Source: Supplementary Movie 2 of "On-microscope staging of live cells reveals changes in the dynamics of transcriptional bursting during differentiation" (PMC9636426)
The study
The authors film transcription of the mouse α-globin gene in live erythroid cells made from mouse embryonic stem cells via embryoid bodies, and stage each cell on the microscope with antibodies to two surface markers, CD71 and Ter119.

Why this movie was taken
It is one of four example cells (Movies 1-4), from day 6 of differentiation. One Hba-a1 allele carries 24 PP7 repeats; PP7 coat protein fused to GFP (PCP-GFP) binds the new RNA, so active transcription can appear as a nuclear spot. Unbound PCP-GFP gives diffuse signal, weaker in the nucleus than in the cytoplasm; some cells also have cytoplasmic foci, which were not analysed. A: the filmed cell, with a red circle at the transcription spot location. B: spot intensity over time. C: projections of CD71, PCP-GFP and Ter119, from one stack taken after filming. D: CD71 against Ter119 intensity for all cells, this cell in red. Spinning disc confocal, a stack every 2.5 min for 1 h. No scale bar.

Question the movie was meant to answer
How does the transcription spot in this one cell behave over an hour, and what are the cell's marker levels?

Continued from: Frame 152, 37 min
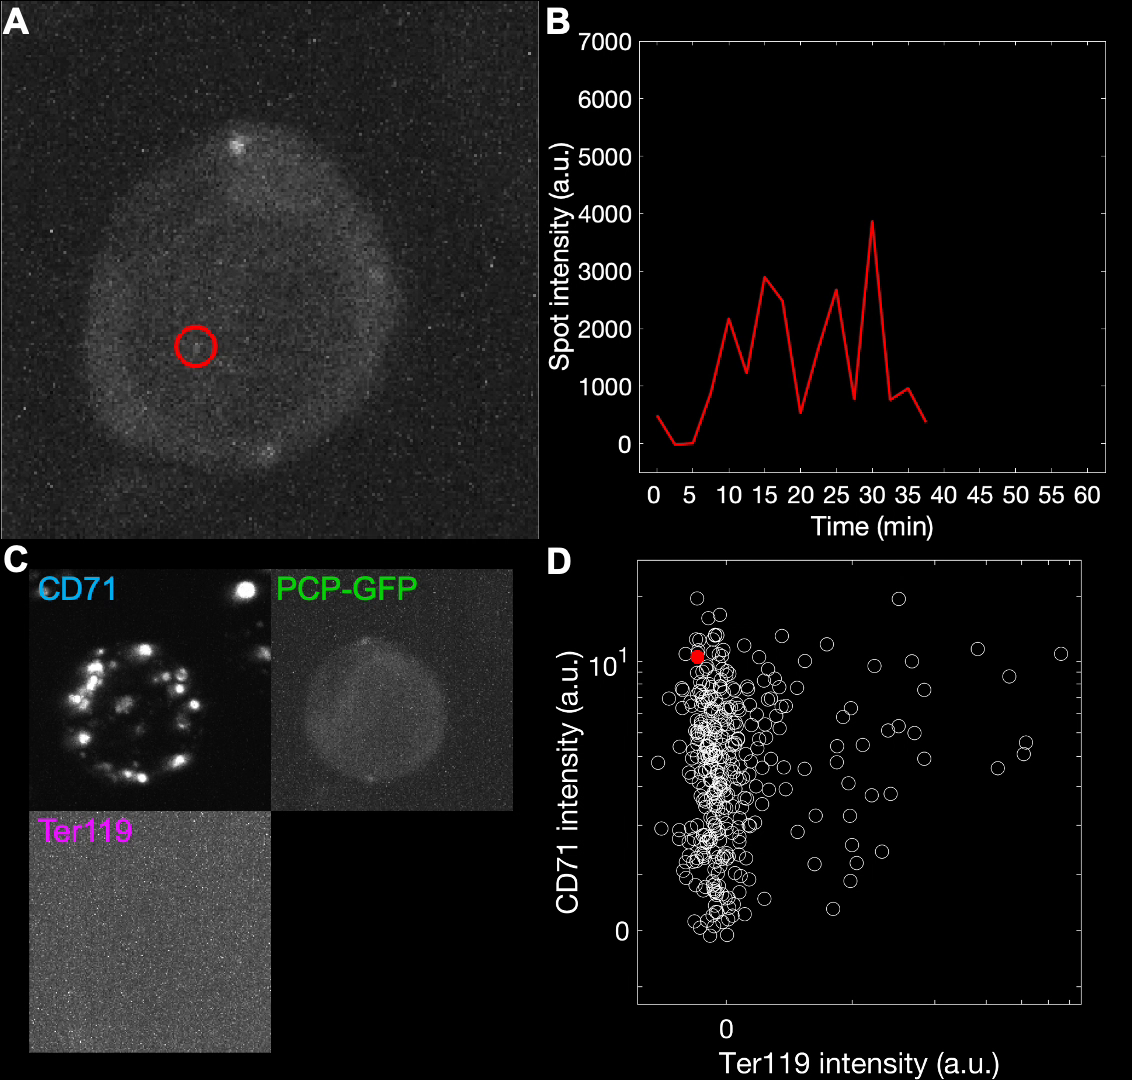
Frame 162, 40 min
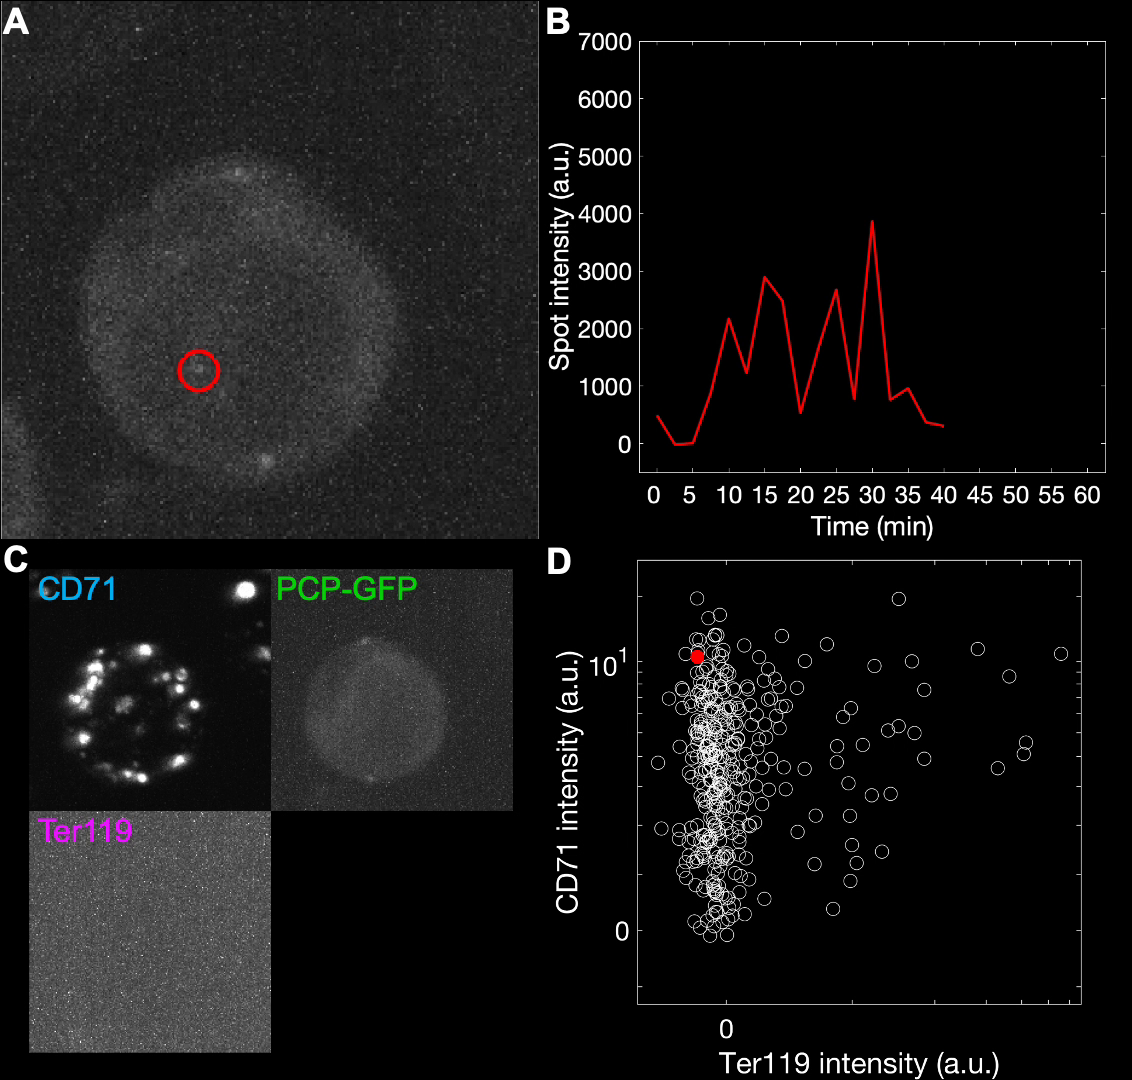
The allele stays in its low state: its trace slips only from about 400 to 300, a change too small to interpret, and a faint PCP-GFP speck remains at the gene's place in the nucleus. Four readings in a row now lie below 1000, the longest such stretch since firing began at 7 min, which strengthens the case for a longer promoter pause over a brief gap between convoys.

The promoter is probably not fully shut. The speck is weak but clearer than any other point in the nuclear haze, as it was at 37 min, whereas nothing stood out at the gene during the silence at 2–5 min. If transcripts stay about two minutes, RNA present at 37 min should mostly have left, so the residue probably comes from an occasional new polymerase. One slow-to-release transcript would look the same.

The focus at the cell edge has dimmed sharply while the one at the opposite side persists, so the dimming is probably local dispersal or movement out of view, with no matching change at the gene. The cell has become rounder, with a blunt bulge at one end.

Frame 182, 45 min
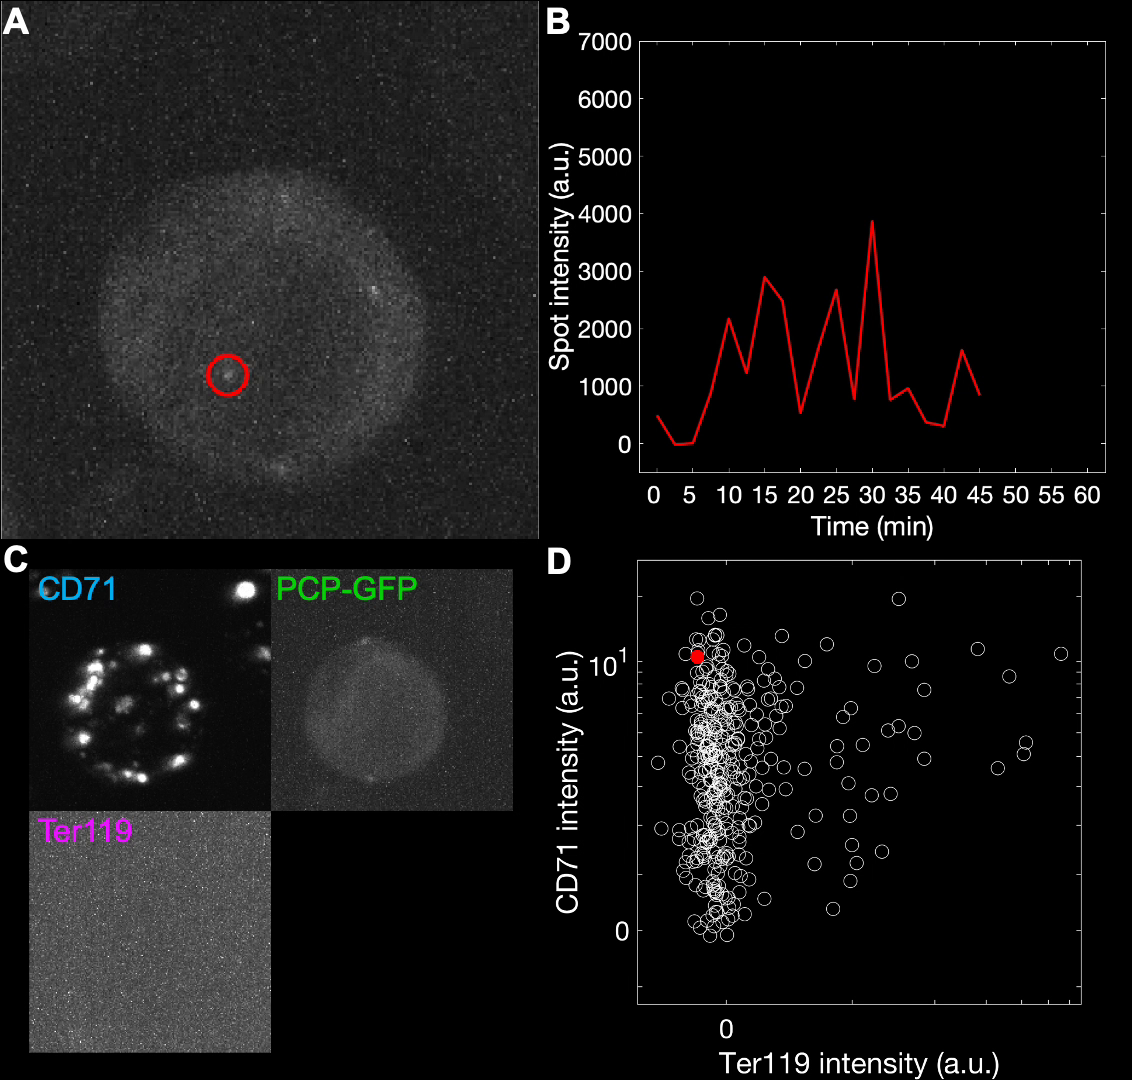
The allele has come out of its pause with a smaller pulse that is already fading. Its trace rises from about 300 to 1600 at 42 min, when a compact PCP-GFP spot returns at the gene's place in the nucleus, then falls to about 850, leaving a faint speck. The low state therefore lasted roughly 8–10 min, and the locus remained competent to restart.

The peak is below those at 10, 15, 25 and 30 min, so probably fewer polymerases loaded, although a higher maximum between stacks could have been missed. Only about half the signal cleared in this step, against 70–80% in the steepest earlier falls. Some initiation probably continued after 42 min, though late-loaded or slowly released RNAs would look similar.

The cell has rounded up and shifted, carrying the gene spot with it. At 42 min one rim focus faded just as the gene brightened while the opposite one held steady; now the first has returned, the second has dimmed and a sharper one has appeared in the probable cytoplasm. The rim foci and the gene again vary independently.

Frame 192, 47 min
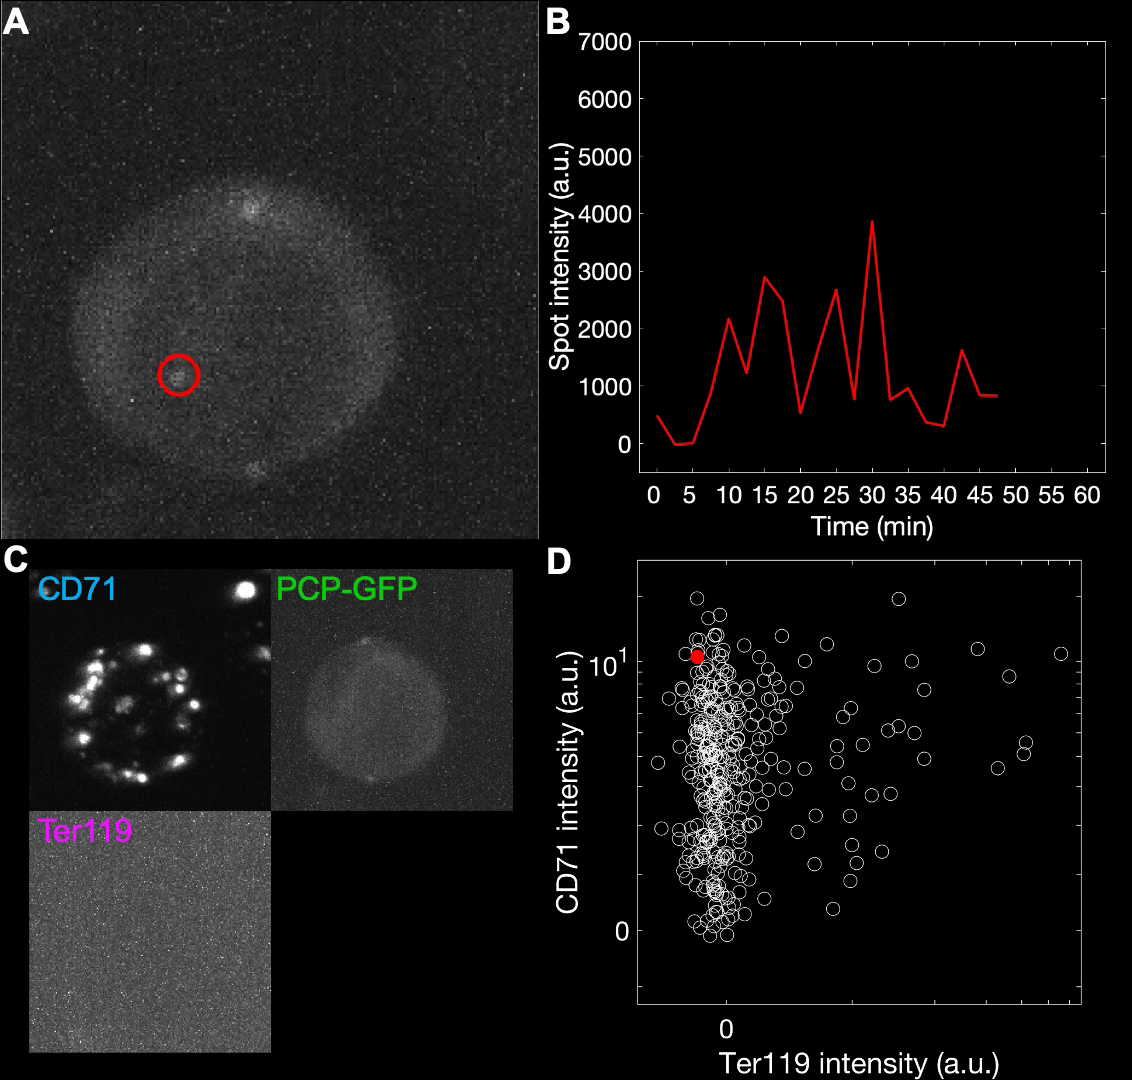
The allele is holding at a low level instead of emptying: its trace is almost unchanged at about 830, and a dim PCP-GFP spot remains inside the nucleus. After earlier peaks most of the RNA cleared within one step, so much of this signal probably comes from transcripts started since 45 min. That supports the suggestion that some initiation continued after the 42 min pulse, with sparse loading now roughly matching release. A few slowly released RNAs could also hold the value steady, and matching readings could hide a brief pulse between stacks.

The spot looks broader and fuzzier, perhaps because the locus moved during imaging or lies slightly out of focus. It moved in the same direction as the cell but further, ending nearer the nuclear edge, while two rim foci shifted about as far as the cell. Slight nuclear rotation or chromatin motion may account for the difference. One of those foci brightened with no matching gain at the gene, and a third is no longer visible.

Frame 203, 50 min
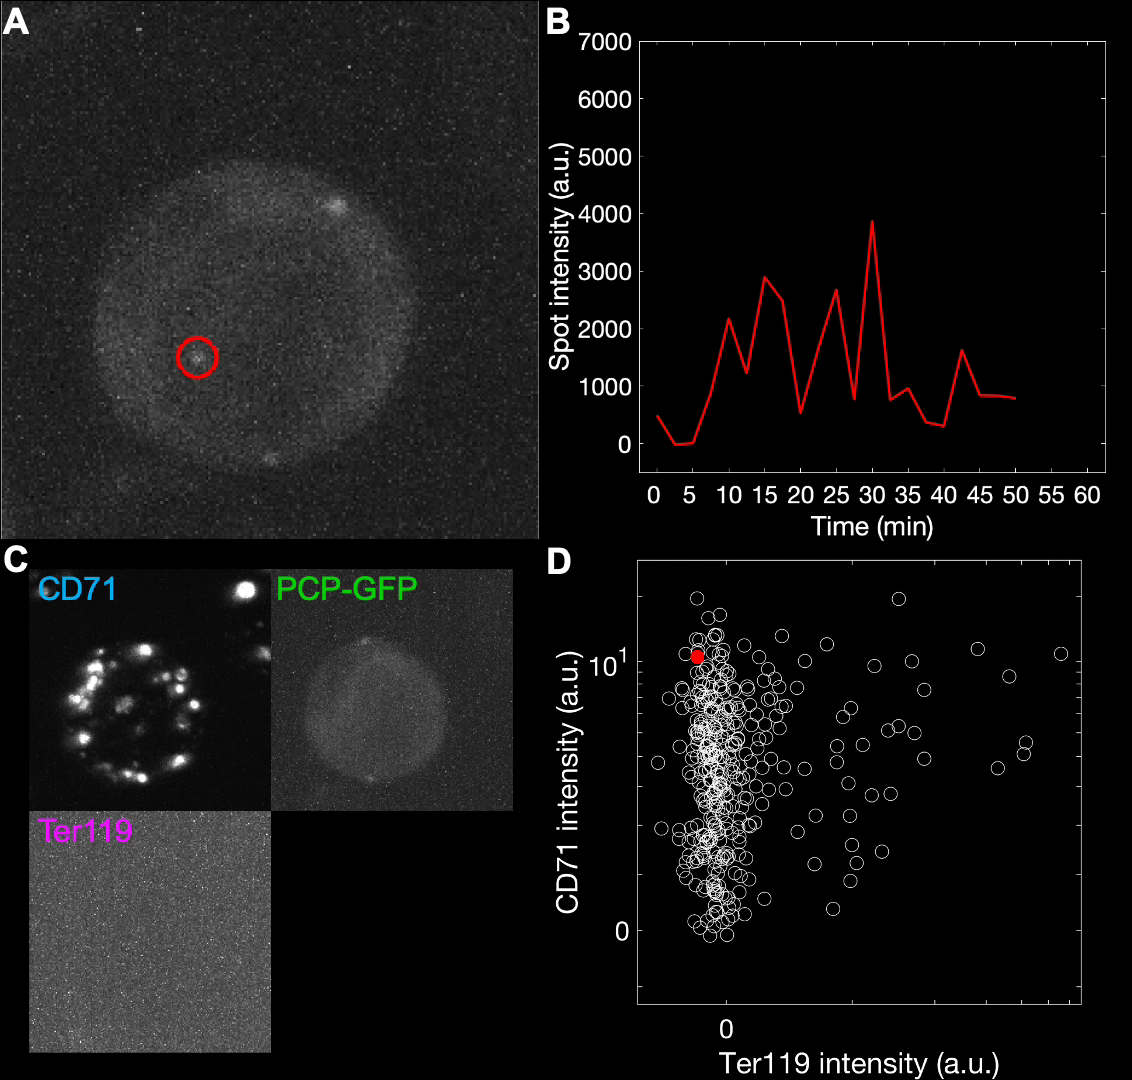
The allele is still ticking over at a low rate: its trace slips only from about 830 to 790, and a dim PCP-GFP spot persists in the nucleus. Three readings spanning 5 min now agree closely, longer than a typical transcript seemed to stay after earlier peaks. Leftover RNA from the 42 min pulse is therefore a weaker explanation, and sparse initiation balanced by release a stronger one. A few unusually slow transcripts, or small pulses falling between stacks, could still give this plateau. It sits above the 300–400 readings of the earlier pause, so the promoter is probably not fully off, though it is loading far fewer polymerases than during the peaks.

The gene spot shifted roughly with the cell, as did one rim focus. The brighter focus appears much further along the rim, so it probably moved through the cytoplasm independently, unless it is a different focus; rotation of the whole cell would not leave the others in place.

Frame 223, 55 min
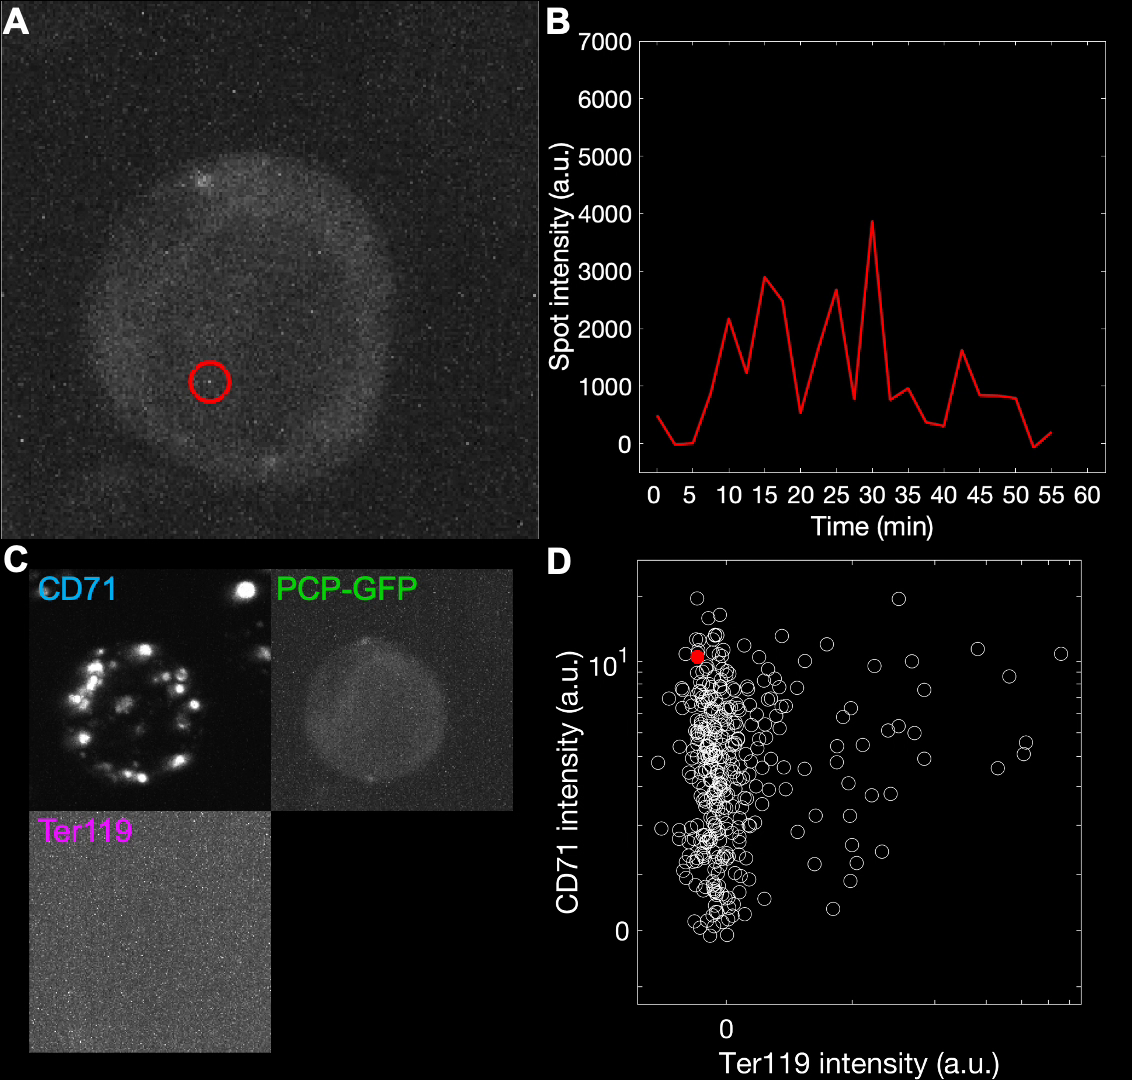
The allele has stopped transcribing, or nearly so. Its trace drops from about 790 to zero at 52 min and reads only about 200 at 55 min, with no convincing PCP-GFP spot in the nucleus. The sparse initiation inferred at 45–50 min has probably ceased, and its last RNAs have left within one step. This first return to baseline since 5 min shows that the 800 plateau was real signal, and it argues against a permanent floor of activity between pulses. The 200 is not a restart: the pinpoint at the site was already at that same image position while the cell moved, so it is probably detector noise. The lows at 37–40 min were different, because a small speck then stood clear of the nuclear haze at the gene, so this pause looks deeper.

Bleaching is unlikely, since diffuse PCP-GFP persists. The brighter rim focus has turned back along the cytoplasm: it returns past where it lay at 47 min and continues toward the other side, while the focus opposite stays near its place. If it is one body throughout, it moves back and forth independently of the nucleus and of the other focus.

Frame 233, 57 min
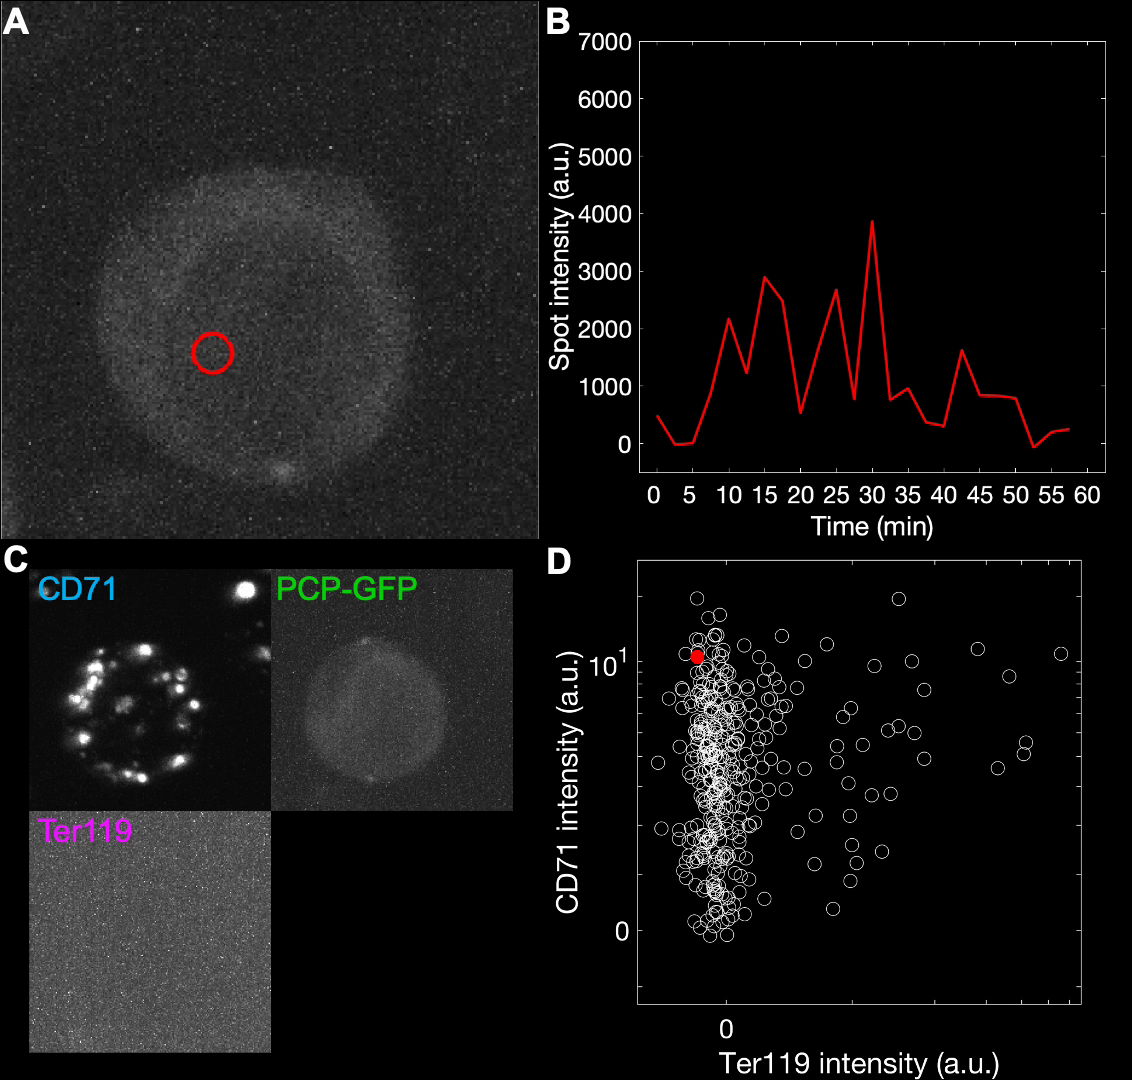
The allele remains silent, or very nearly so. Its trace is about 250, essentially unchanged from 200, and no PCP-GFP spot stands out at the circled site. Three readings near baseline span about 5 min, longer than transcripts seemed to stay at the gene, so RNA from the 45–50 min plateau has probably cleared without steady replacement. The reporter is still present in nucleus and cytoplasm, so lack of PCP-GFP is an unlikely cause. The pinpoint blamed for the 55 min reading is gone while the value persists, so that small offset is better explained by general background fluctuation, although a lone transcript cannot be excluded.

The locus restarted after its earlier quiet periods, so this could be another pause and not permanent shutdown.

The travelling rim focus is no longer visible, while the one on the opposite side has brightened. The stack taken after filming shows weak foci on both sides, so the missing one may have left view temporarily, or another may have formed.

